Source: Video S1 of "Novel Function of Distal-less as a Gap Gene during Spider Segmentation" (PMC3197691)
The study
The authors examine the gene Distal-less, known for its role in appendage development, in the common house spider Achaearanea tepidariorum. They look at where it is expressed in embryos, knock it down by injecting double-stranded RNA into mothers (parental RNAi), and examine the offspring as embryos, larvae and, where they survive, adults.

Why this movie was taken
It is the untreated reference for prey-catching behaviour, to be compared with a similar movie of an RNAi spider. It shows one wildtype spider with a Drosophila fly as prey, in a single colour view with no fluorescent marker. The four walking legs are named L1 (front) to L4 (rear). In the final frames the authors coloured legs red and labelled them L1 to L4; the red is an added overlay, not a stain. No clock or scale bar is visible in the first and last frames, and the frame interval, playback speed and magnification are not stated. The age and sex of the spider are not given in the caption.

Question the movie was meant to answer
How does a wildtype spider deal with its prey, and how does it use its different pairs of walking legs while doing so?

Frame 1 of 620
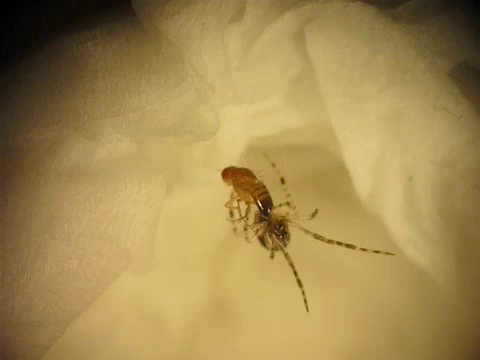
A common house spider, a comb-footed web builder, has a Drosophila within reach, and the movie records the normal prey-handling that the Distal-less knockdown animal will be compared with. The spider's eight walking legs share a body plan but not a job. In theridiids generally, the long front legs probe and hold threads, while the rear pair, L4, carries a comb of serrated bristles on the tarsus that draws silk from the spinnerets and throws it over prey, usually before or along with a venomous bite. Muscles flex the legs, and blood pressure helps extend them. Losing or altering particular leg pairs could therefore disable particular steps, which is why a wildtype reference is needed.

Here the encounter has already begun. The spider hangs off the ground, probably on its own threads since a fine strand runs just above it, with its body against the rear of the fly. Several bent legs crowd around the fly's abdomen and legs, while two long banded legs reach away from the prey, probably the L1 pair, perhaps feeling for or bracing on threads. The fly hangs clear of the ground without a visible coat of silk, but single strands could be too fine to see, so how far wrapping has gone is unknown; this species is reported to throw less silk on flies than on crickets (PMC7725297). One still frame cannot show whether the fly is struggling, or whether it has been bitten.

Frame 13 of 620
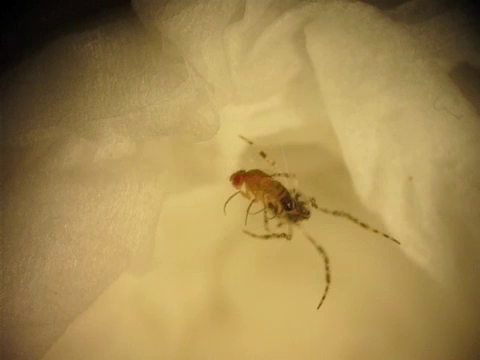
The spider works its legs around the fly in turn, probably throwing silk. A banded leg on the fly's underside swings out past the fly's own legs and then sweeps quickly back beneath it. Its counterpart along the fly's back draws in and then reaches out beyond the head. Alternating strokes of a flanking pair are what L4 does in other theridiids when it pulls silk from the spinnerets and casts it, but I cannot yet confirm the leg identity, and no silk is visible on the fly.

Meanwhile the two long outstretched legs stay put. As the spider's body separates slightly from the fly, then pitches up against its rear, one of these legs bows while its tip barely moves, which supports bracing on threads rather than probing. The body tilt may bring the spinnerets nearer the prey. The fly's front leg unfolds forward, either from struggling or from being tugged; a bite cannot be seen.

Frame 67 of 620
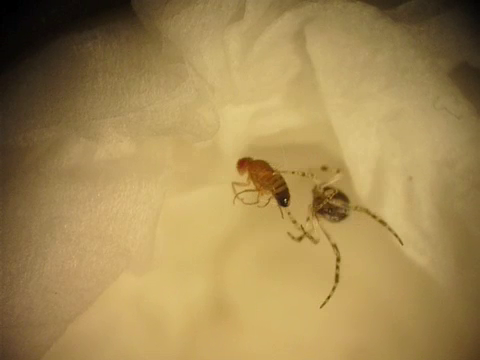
The spider backs off to arm's length and keeps casting at the fly, consistent with wrapping at a safe distance rather than feeding. Its body, pressed against the fly's rear at first, withdraws until a clear gap opens, so the mouthparts are not on the prey now. Two legs still bridge the gap, one to the fly's back and one to its abdomen tip, probably steadying the prey or tensioning threads.

A second, more mobile pair sweeps out past the fly's back and underside, sometimes together, then folds back toward the spider's body. This weakens my emphasis on strictly alternating strokes but still fits L4 drawing out silk and throwing it. The two long legs pointing away hold their tips nearly fixed as the body shifts, again supporting anchoring.

Three functional groups thus emerge: anchoring, steadying and sweeping. The fly's legs change posture, so it may still be struggling; no silk coat is visible.

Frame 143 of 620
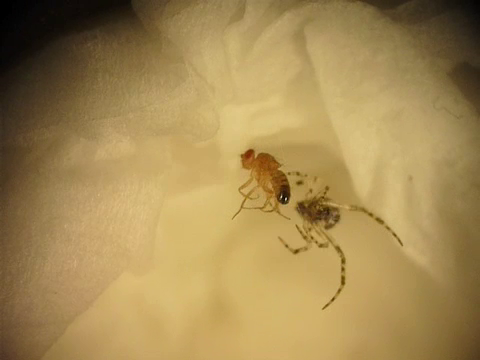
The spider settles into a repeated wrapping-like cycle in which its body moves along with the sweeping legs. It pitches toward the fly's abdomen tip, lifts and withdraws, then pitches in again, so the earlier retreat looks like one phase of a cycle rather than a lasting stand-off. The tapered end now facing the fly is probably the spinneret-bearing tip of the abdomen; if so, each pitch brings the silk source closer while L4 casts.

The flanking pair reaches past the fly's back and underside at about the same time, one leg blurred by its speed, then folds back before the next tilt. This paired rhythm fits pulling and throwing silk better than random probing. The lower leg I called steadying loses clear contact at times, so that role is intermittent, while the upper one stays near the fly's back.

The two long legs keep their tips fixed throughout, giving the rocking body a stable support. The fly's legs shift and its body turns slightly, from struggle or tugging; silk and biting remain unseen.

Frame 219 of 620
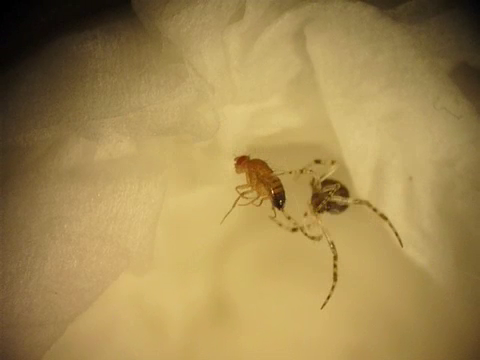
The spider keeps up the wrapping-like cycle, and its abdomen now swings visibly toward the stroking leg. When the body dips below the fly's abdomen tip, a broad, tapered abdomen shows there, with the narrower prosoma and the two long legs on the far side. A leg rooted close to the abdomen then sweeps out past the fly's underside, at least five times in this interval and sometimes blurred by its speed, and folds back after each reach. A leg on the other side sweeps too, sometimes with it and sometimes when the abdomen tilts toward the fly's back. Bringing the spinnerets to the working leg is what drawing and casting silk would need, so this favours a rear-first posture, with L4 stroking and L1 bracing.

A shorter leg stays on the fly's back through much of the interval and another touches the abdomen tip at times, probably steadying the prey; if L1 braces and L4 strokes, these are L2 or L3. The far pair bends and straightens with nearly fixed tips, absorbing the body's rocking, and the spider ends backed off from the fly.

A fine pale strand runs past the contact point, but it hardly moves while the body rocks behind it, so it is more likely a thread of the web than silk being cast. No coat has built up. The fly's legs still shift, from struggling or tugging.

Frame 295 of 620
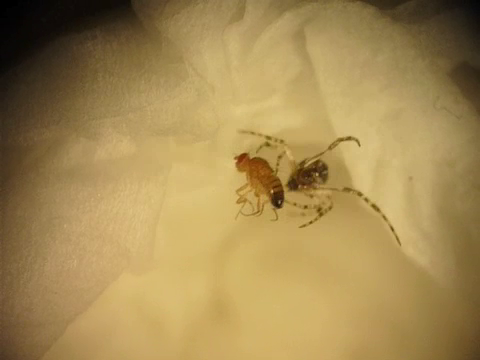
The spider shifts its footing and rises beside the fly while still stroking around it. One of the two far legs leaves its long-held support and plants its tip beside the other's. The second leg is then swung up above the body, apparently a handover of grip on threads that keeps one leg anchored throughout. New holds let a hanging spider pull its body to a different working position.

The shorter legs keep sweeping past the fly's back and underside, while others bridge to its back and rear. The body approaches the fly's abdomen tip, backs off, then closes in again higher up as one near leg reaches past the fly's head. The strokes thus continue during the change of hold, which suggests that support and prey handling are run by separate legs.

A dark, tapered end lies nearest the fly, with a glinting, rounded mass behind it. The prosoma seems to lie in front of the tall abdomen in this view, so the two are easily confused, but the long legs leave from the side away from the fly. This still fits rear-first work, with L1 on the threads and L4 stroking. No coat shows, no bite is resolved, and the fly's legs keep changing posture.

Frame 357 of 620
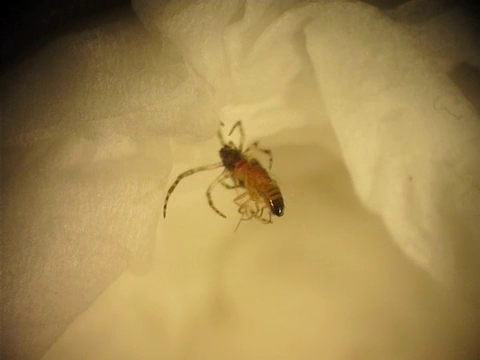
The spider stops stroking at the fly's rear, turns and travels to the other end of its prey, probably to work on it from a new side. At first its tapered abdomen points at the fly's rear, with the prosoma and long legs beyond. The body then swivels beside the fly until prosoma and rounded abdomen are clearly separate, and the prosoma takes the lead. The long legs swing round with it and reach ahead one after the other for new holds. The spider then slides behind the fly, its abdomen trailing past the fly's rear, and emerges with its prosoma beyond the fly's head.

The turn shows where the long legs belong: they root on the prosoma and lead it, so they are most likely L1. The rear therefore faced the fly during the earlier strokes, and the stroking pair was probably L4. The passage could also be a search for a place to bite, but the spider carries its mouthparts past the fly's head, and no bite is resolved.

The fly stays suspended almost in place while the spider climbs past, so threads too fine to see probably hold it. Its legs draw in slightly, from flexion or tugging.

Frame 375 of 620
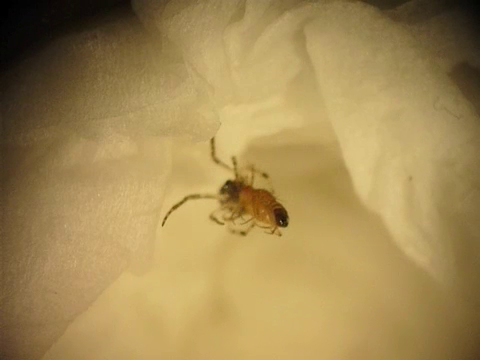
The spider resumes wrapping-like strokes from the fly's head end. It lowers its body beside the fly's head, holding on with one long leg stretched sideways and another extended up toward the wall, probably gripping threads. The upper leg lengthens as the body drops, so these two legs carry and steady the spider while the others are free.

The shorter legs bend, reach along the fly's back and under its abdomen, and fold back several times in quick succession. Both long legs spring from the dark prosoma, which now lies beyond the fly's head, and a second dark patch between it and the fly is probably the abdomen. The rear would then face the prey again, and the strokes fit L4 drawing silk from the spinnerets and throwing it, with L1 anchoring, although overlap still hides much of the body.

The fly's projecting leg is drawn in late in the interval and its body rolls slightly, so its limbs now lie closer to the trunk. Tightening silk probably does this, but pulling by the spider or flexion by the fly could too; neither silk nor a bite is resolved.

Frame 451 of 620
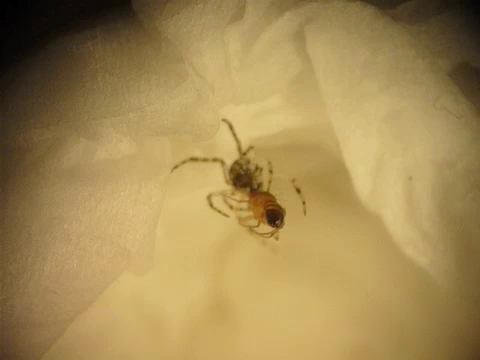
The spider regrips higher and hoists its body above the fly's head end, then works its legs faster around the prey, probably still wrapping. It starts with slow reaches along the fly; then both long legs shift their tips upward almost together, so the other legs or a dragline must briefly carry the load, and the fly swings to hang more steeply below. The fly thus seems tethered to the spider, by its grip or by unseen silk. Once the long pair holds still again, a leg on each side of the prey strokes, at times fast enough to blur, while shorter bent legs stay close to the fly, probably steadying it.

As the spider rises, its parts come apart enough to read. The long legs spring from a small, dark, rounded prosoma; behind it stands a tall, pale-marked abdomen whose dark, tapered end points at the fly. The spider is therefore probably rear-first again, with L1 bracing and L4 casting, although the tall abdomen hides some leg bases.

The fly extends a leg, draws it in, extends it again and finally folds it, so tightening silk cannot yet have pinned its limbs for good. Neither silk nor a bite is resolved.

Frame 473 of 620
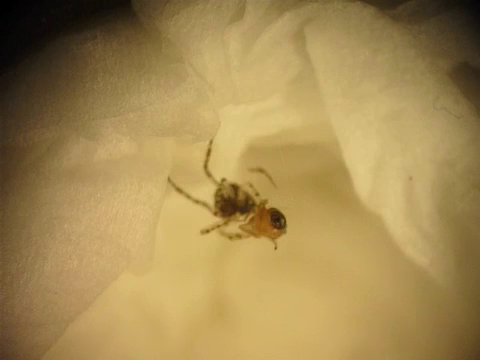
The spider makes wrapping-like strokes around the fly, with its rear probably toward the prey. As the body turns, the long outstretched legs can be traced to a dark, narrow region on the far side, probably the prosoma, while the pale-striped, rounded abdomen lies nearer the fly. This favours L1 as the anchors and L4 as the silk-throwing pair, although overlap still hides the leg bases.

The body lifts clear of the fly, closes in, then lifts again while a leg on each side reaches out widely, both together at one point, before drawing back close to the prey. One anchoring leg straightens around an almost fixed tip as the body shifts; the other bends as the body sinks.

The fly swings and rolls until its dark abdomen tip turns toward the viewer, and most of its legs end up closer in. Tugging or tightening silk probably turns it, but silk and biting remain unresolved.

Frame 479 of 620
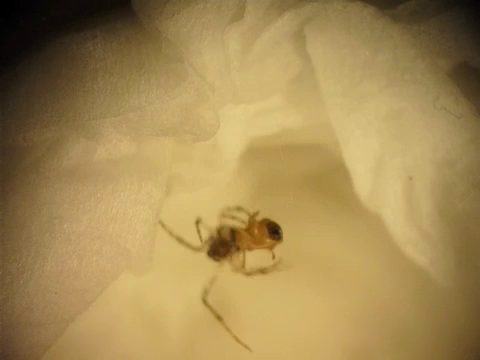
The spider keeps making casting-like strokes at the fly while lowering and turning its body, then shifts one of its supports. The strokes alternate at first: the leg reaching over one side of the fly draws in as its counterpart extends on the other, then stays out beneath the prey. This is the left-right rhythm expected of L4 pulling and throwing silk, although no strand is resolved.

Next the body drops and swivels beside the fly, and one long anchoring leg disappears from its upper hold as a long leg now stretches far below the body. This is probably the same leg, a suspected L1, swung down to find a new thread, but a blurred leg crosses below beforehand, so the identity is uncertain. The other long leg keeps its hold, so support is never wholly lost.

The fly turns with the spider but barely shifts, and its projecting leg hardly changes posture. It may be more restrained, or simply pausing; no bite is visible.

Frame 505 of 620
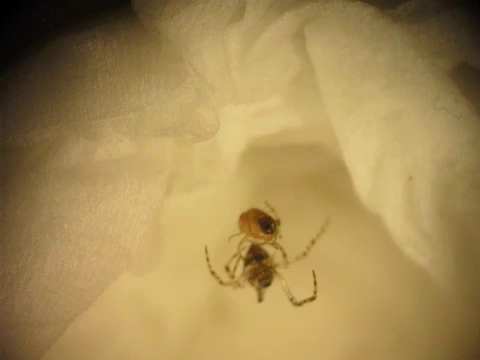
The spider swings its long axis into line behind the fly and keeps handling it, now in a posture that fits rear-first wrapping. The body separates into two parts with a narrower, tapered one nearest the fly. The legs appear to spread from the middle and far part, so the tapered part is probably the abdomen with its spinnerets, and the far part the prosoma. A leg on each side of the taper reaches back to the prey, as expected of L4, supporting that assignment.

The long legs are not fixed anchors here. The lowered one folds beneath the body, then makes a fast, blurred sweep outward; the other holds until the body turns, then is drawn in or points toward the viewer. They are probably L1, searching for new threads. At the end another leg flicks outward while bent side legs stay still, perhaps gripping.

The fly rolls until its dark abdomen tip faces the viewer, probably turned by the legs at its surface. Silk remains unresolved, and no bite is visible.

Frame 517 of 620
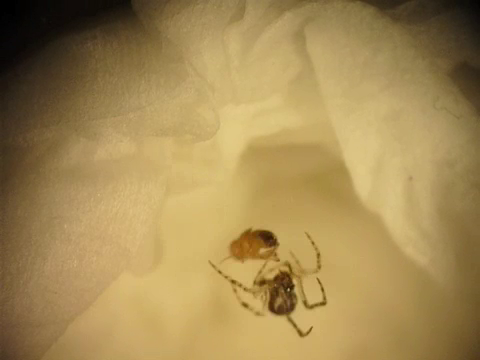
The spider turns the fly and draws it along as it sinks, with close handling followed by release, which still fits wrapping. A leg first makes a fast, blurred sweep to one side, and then a long leg extends below the body, probably to find a supporting thread. The fly swings until its striped abdomen points at the spider, and the spider's body closes on the tip with bent legs on both sides. The body then drops away as the legs on one side reach far out, and finally the fly rolls crosswise and drops with it by more than half its own length. Legs, perhaps with unseen silk, probably transmit this pull.

The spider also rolls, so that its glinting prosoma now lies in front of the rounded, pale-marked abdomen. Several legs therefore seem to converge near the prey, which need not mean that the spider has turned to face it. The lower long leg starts beside the prosoma and crosses in front of the abdomen, so it is probably L1 on a support thread. The leg bases overlap too much to say which pair touches the fly. The close contact could have allowed a bite, but neither a bite nor a silk coat is resolved.

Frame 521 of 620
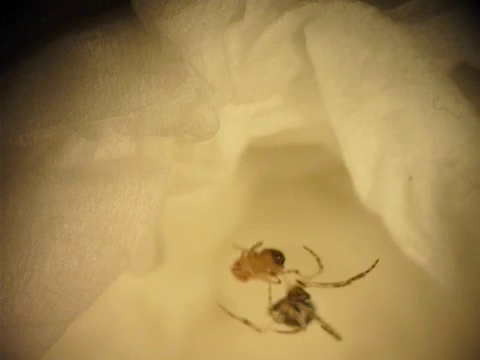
The spider throws one long leg out to the side while other legs keep contact with the fly, probably seeking a thread to brace on as it pulls or positions its prey. The leg that was sharply bent beside the body begins to open, blurred by its speed, and a long leg then stands almost straight on that side, most simply the same leg. The body rolls and shifts toward it, and two shorter, bent legs still bridge to the fly's rear.

The fly first turns its dark abdomen tip toward the spider, then swings back crosswise as both sink, so it still follows the spider through leg contact or unseen silk. Its legs project freely, arguing against tight wrapping.

The small, dark prosoma lies on the side toward the fly, with the pale-marked abdomen below it. The extended leg arises near the prosoma, so it is probably L1. The body lies more side-on than rear-first or head-on to the prey, so the spinnerets could still be brought to the fly by a small turn. Overlap leaves the other leg identities uncertain, and no bite is visible.

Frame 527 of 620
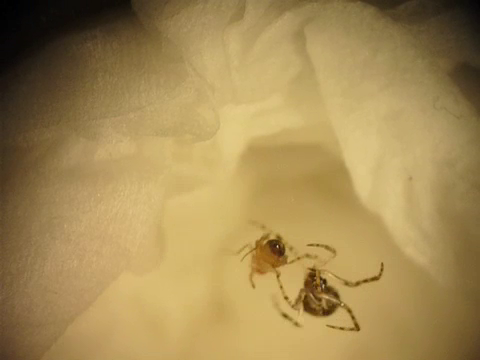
The spider now divides its legs between support and prey handling. Three legs, two beside the suspected prosoma and one on the far side of the abdomen, settle with nearly fixed tips, probably braced on threads. The legs nearest the fly do the moving.

One leg, stretched away at first, comes in to touch the fly's underside, bends into a loop below the body, then folds back toward the spider, blurred by speed. Others keep bridging to the fly's abdomen, and at the end a banded leg seems to reach past its far side.

As the body turns, a tapered projection, probably the spinneret-bearing end of the abdomen, briefly points at the fly, with the looping leg beside it. This favours L4 casting silk while the spider works side-on, with its prosoma not far from the prey.

The fly pivots head-down, then turns its abdomen tip toward the viewer, extending a leg briefly. Its limbs remain loose, and neither silk nor a bite is resolved.

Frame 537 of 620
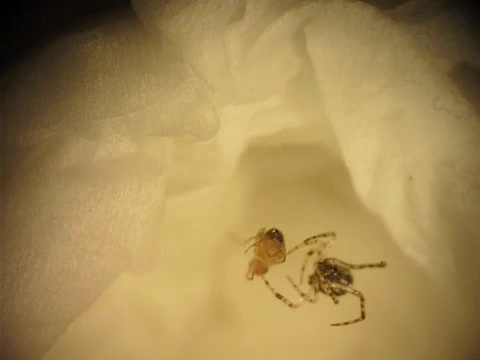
The spider now makes clearer alternating strokes around the fly, the best evidence so far for L4 casting silk. A leg below the prey first sweeps through a fast, blurred arc and folds beneath the spider's body while its counterpart reaches past the fly's upper side. The pattern then reverses: the lower leg stretches far out as the upper one draws back. By the end, both appear folded between spider and prey. Each leg's reach repeats after about six frames, with the two sides out of step, a steady left-right rhythm rather than random probing. A tapered part of the body, probably the spinneret-bearing tip of the abdomen, turns toward the fly during the first sweep and perhaps again at the end.

Two long legs away from the prey keep nearly fixed tips, probably braced on threads, while two shorter ones bridge to the fly and seem to steady it. A sharply bent leg overlaps the upper of these two, but its tip ends short of the fly and hardly moves, so it probably still holds a thread.

The fly pivots back and forth with little net displacement, which could spread silk around it. It briefly extends a leg, so it is not tightly bound; neither silk nor a bite is resolved.

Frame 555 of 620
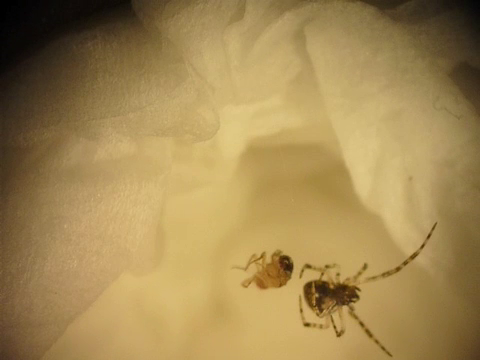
The spider lets go of the fly and turns rear-first, which makes its front and rear legs easy to tell apart. After one more alternating round of strokes, the lower leg sweeping out blurred and then the upper reaching over the fly, the legs that touched the prey withdraw. Another leg swings high as the body rotates, and the spider settles with its prosoma away from the prey and its tapered abdomen pointing at it.

Two long legs now stretch ahead from the prosoma, almost certainly L1 finding threads. One of them is the leg that had been braced below the body, now swung forward. Shorter bent legs flank the abdomen and hook toward the fly; the outermost on each side are probably L4. Whether these are the legs that had just stroked or those that had steadied the fly cannot be followed through the turn, so L4 as the stroking pair remains an inference from posture.

The fly stays suspended without visible leg contact and sinks slightly alongside the spider, so unseen silk probably holds it. Its legs look partly drawn in. The spider may be resuming casting or preparing to haul it; no silk or bite is resolved.

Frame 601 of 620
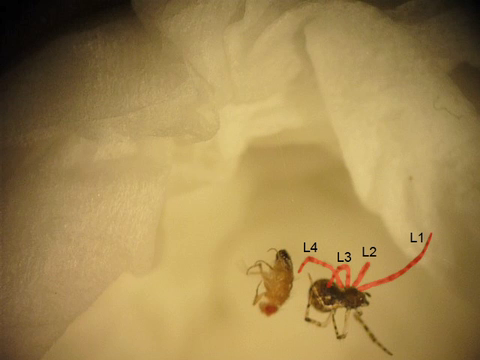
The spider holds its rear-first prey-handling posture, and the authors' overlay now identifies the legs on one side. L1 reaches far forward from the prosoma, L2 and L3 lie between, with L3 folded back toward the abdomen, and L4 arches past the abdomen toward the fly. This supports L1 finding or holding threads and L4 working the prey, since only L4 can easily reach both the spinnerets and prey held behind the body; the labels name the legs, while their roles are inferred from posture and movement.

A leg on the unlabelled side, probably the other L4, hooks around the abdomen's rear, its tip close to where the spinnerets should be, as expected of a leg drawing silk, though no strand is resolved.

Just before the labels appear, the spider sinks slightly and the fly pivots until it hangs head-down, its eye lowest. With no clear leg contact, it probably swings on unseen silk. Its legs remain uncovered, so no full wrap is visible, and no bite is seen. The stillness afterwards is a held, annotated image, not a behavioural pause.

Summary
A comb-footed spider secures prey by dividing work among its legs while hanging on threads. In other theridiids, L4 pulls silk from the spinnerets and throws it over prey before or around the venomous bite. Here the spider is already at the fly's rear in frame 1. Through about frame 295 it repeatedly closes in and backs away, swinging its tapered abdomen toward the fly (clear by 141–189) while mobile legs stroke around the prey and two long legs brace. It then turns, slides behind the fly prosoma-first, emerges beyond its head (357) and resumes the strokes from that end (375–473). It shifts its supports (417, 479), comes into line rear-first (505), and sinks with the fly (513–521). The clearest alternating strokes follow (527–543), each leg repeating about every six frames. By 555 it has released leg contact and turned rear-first, and from 557 a held image labels L1 to L4. The fly stays suspended and follows the spider, so unseen silk probably tethers it. No full wrap, bite or feeding is resolved. Elapsed time is unknown because playback speed is not given.

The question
The movie answers partly. This wildtype spider holds, turns and repositions its fly with repeated leg strokes, probably while wrapping it. It works mostly with its rear or side to the prey: L1 reaches forward from the prosoma to threads, and L4 hooks back toward the fly. Frames 501–505 and 549–557 show this posture clearly, and the turn at 309–317 traces the long legs to the prosoma. The stroking legs were therefore probably L4, and the shorter legs that steady the fly L2 or L3, but individual legs cannot be followed throughout, especially at 505–555. Silk-throwing itself is inferred. The companion movie shows a knockdown spider without L1 in a similar rear-first posture, with two long legs reaching away that its labels suggest are L2; its authors report L4 as the main silk-handling pair in both and no significant difference in behaviour. L1 thus seems not to be essential for wrapping, though each movie shows only one animal.

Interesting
1. The fly keeps moving its legs late and never gains a visible coat, yet it hangs and travels with the spider. A few strands may tether small prey without dense wrapping; this species is reported to throw less silk on flies than on crickets (PMC7725297), and cobweb weavers wrap prey partly with gluey aggregate silk. Moderate confidence; dark-field imaging or electron microscopy of interrupted captures could reveal the silk.

2. Prey-handling strokes vary: sometimes both sides reach together (49, 71, 465), sometimes they alternate (473–479, 527–543), and the abdomen tends to swing toward the stroking leg. Left–right coordination may adjust to prey position or struggling. Low to moderate confidence, since leg identity is uncertain; high-speed filming from two angles, with marked legs and live versus freshly killed flies, would test it.

3. The long legs sometimes change holds one at a time (267–277, 479), but at 417 both moved within two frames, and by 505 neither was a fixed anchor, so other legs or a dragline must have borne the load. L1 may provide preferred, not essential, support, with L2 able to take over, as the companion movie suggests. Low to moderate confidence; reversibly restraining L1 or L2 while measuring thread tension and capture success would test this, and help separate loss of support from other knockdown effects.

